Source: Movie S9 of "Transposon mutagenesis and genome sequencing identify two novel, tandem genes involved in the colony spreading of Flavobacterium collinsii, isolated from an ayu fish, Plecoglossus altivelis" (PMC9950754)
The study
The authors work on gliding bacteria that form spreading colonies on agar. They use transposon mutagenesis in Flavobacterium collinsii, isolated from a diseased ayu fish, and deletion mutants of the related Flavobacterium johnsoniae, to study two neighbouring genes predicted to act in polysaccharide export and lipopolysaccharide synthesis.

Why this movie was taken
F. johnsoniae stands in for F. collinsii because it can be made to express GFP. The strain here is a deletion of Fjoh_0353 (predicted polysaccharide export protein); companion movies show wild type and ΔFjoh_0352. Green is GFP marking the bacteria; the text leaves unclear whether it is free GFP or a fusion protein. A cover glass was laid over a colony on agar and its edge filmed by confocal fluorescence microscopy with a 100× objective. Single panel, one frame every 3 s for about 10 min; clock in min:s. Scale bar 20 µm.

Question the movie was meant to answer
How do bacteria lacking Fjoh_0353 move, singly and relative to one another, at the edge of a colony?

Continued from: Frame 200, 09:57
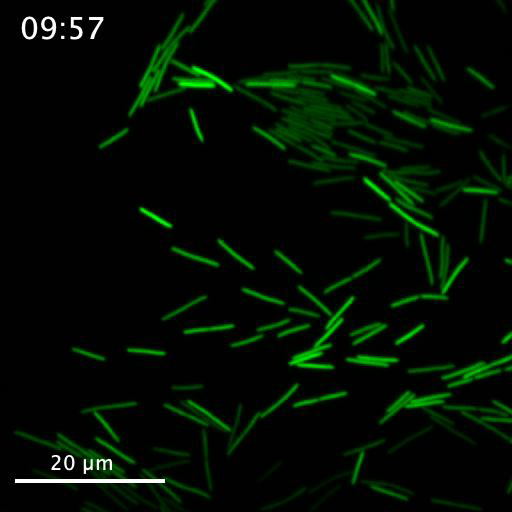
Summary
*F. johnsoniae* cells lacking Fjoh_0353 still glide. In work on this species, envelope motors powered by the proton motive force (PMC8986121) move the adhesin SprB over the cell surface and push the rod along its axis. Here each rod appears self-propelled, while contact mostly steers and briefly gathers cells.

At 00:00 the edge held aligned rafts and solitary rods. A small raft moved outward by 01:06, loosened by 01:45, and followers gathered behind it at 02:03–02:27. By 03:03 these files were splitting, and by 05:57 the raft had become an open array of mostly separate rods. That array is still recognisable at 09:57, so these pioneers had nearly stalled while cells behind them kept gliding. Speeds ran from near zero to about 1.1 µm/s (05:57–06:06). Rods met, turned, slid past and parted throughout; a few moved back toward the colony, and one reversed twice between 05:24 and 05:36. The largest raft barely shifted, though single cells crossed it from 06:27 to 09:36. The dimming at 05:27 was probably focal.

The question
Singly, mutant cells glide on open agar at variable speeds, the fastest runs near 0.9–1.1 µm/s (03:03–03:36, 05:57–06:06, 07:48–08:12). Wild type averages about 1.7 µm/s on glass (PMC8986121), a different surface. Relative to one another, they align on contact and form small files and stacks (02:27, 08:30), but slide past and separate within seconds to minutes (03:03, 04:03, 09:36).

The companion movies sharpen this. The wild-type edge advances as broad, crowded sheets: about four-fifths of cell area lies in clusters of roughly ten or more cells, against about a third here, and only about 6% in isolated cells, against about 27%. Cells lacking Fjoh_0352 hardly move, so the two mutants differ. Fjoh_0353 is therefore not required for gliding or alignment, but its loss goes with scattered, loosely joined groups, as expected if cells cohere less. One movie per strain, unequal cell density and no complemented strain leave that cause unproven.

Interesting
1. Pioneers stall while followers move. Between 05:57 and 09:57 the front array shifted by about 1.5 µm on average, mostly drift. A small outlying group also sits still in the wild-type movie, so the stall is probably not mutant-specific. Untouched agar may be dry or lack slime; wild-type cells are reported to follow earlier tracks (PMC7918930). The stall is fairly certain, the cause a guess. Test by comparing speed on fresh, previously crossed and wetter agar, with slime stained.

2. Contact turns neighbours. Touched poles moved outward at 04:30, 05:54 and 08:24, consistent with one cell pushing another around a gripped point. I am moderately confident, but some rods turned without visible contact. Test by tracking both poles at higher frame rate and pairing motile cells with gliding-defective ones.

3. Stationary raft cells look dim, whereas several cells crossing the raft are bright (06:57–09:57). The raft was already about half as bright as a separate parallel cluster at 00:00, and both fade by about a third, so bleaching during the movie did not create the difference. That cluster is also still yet bright, so stillness alone does not dim cells. Expression, focal height or earlier light exposure are likelier. Test with z-stacks and a constitutive second fluorophore.

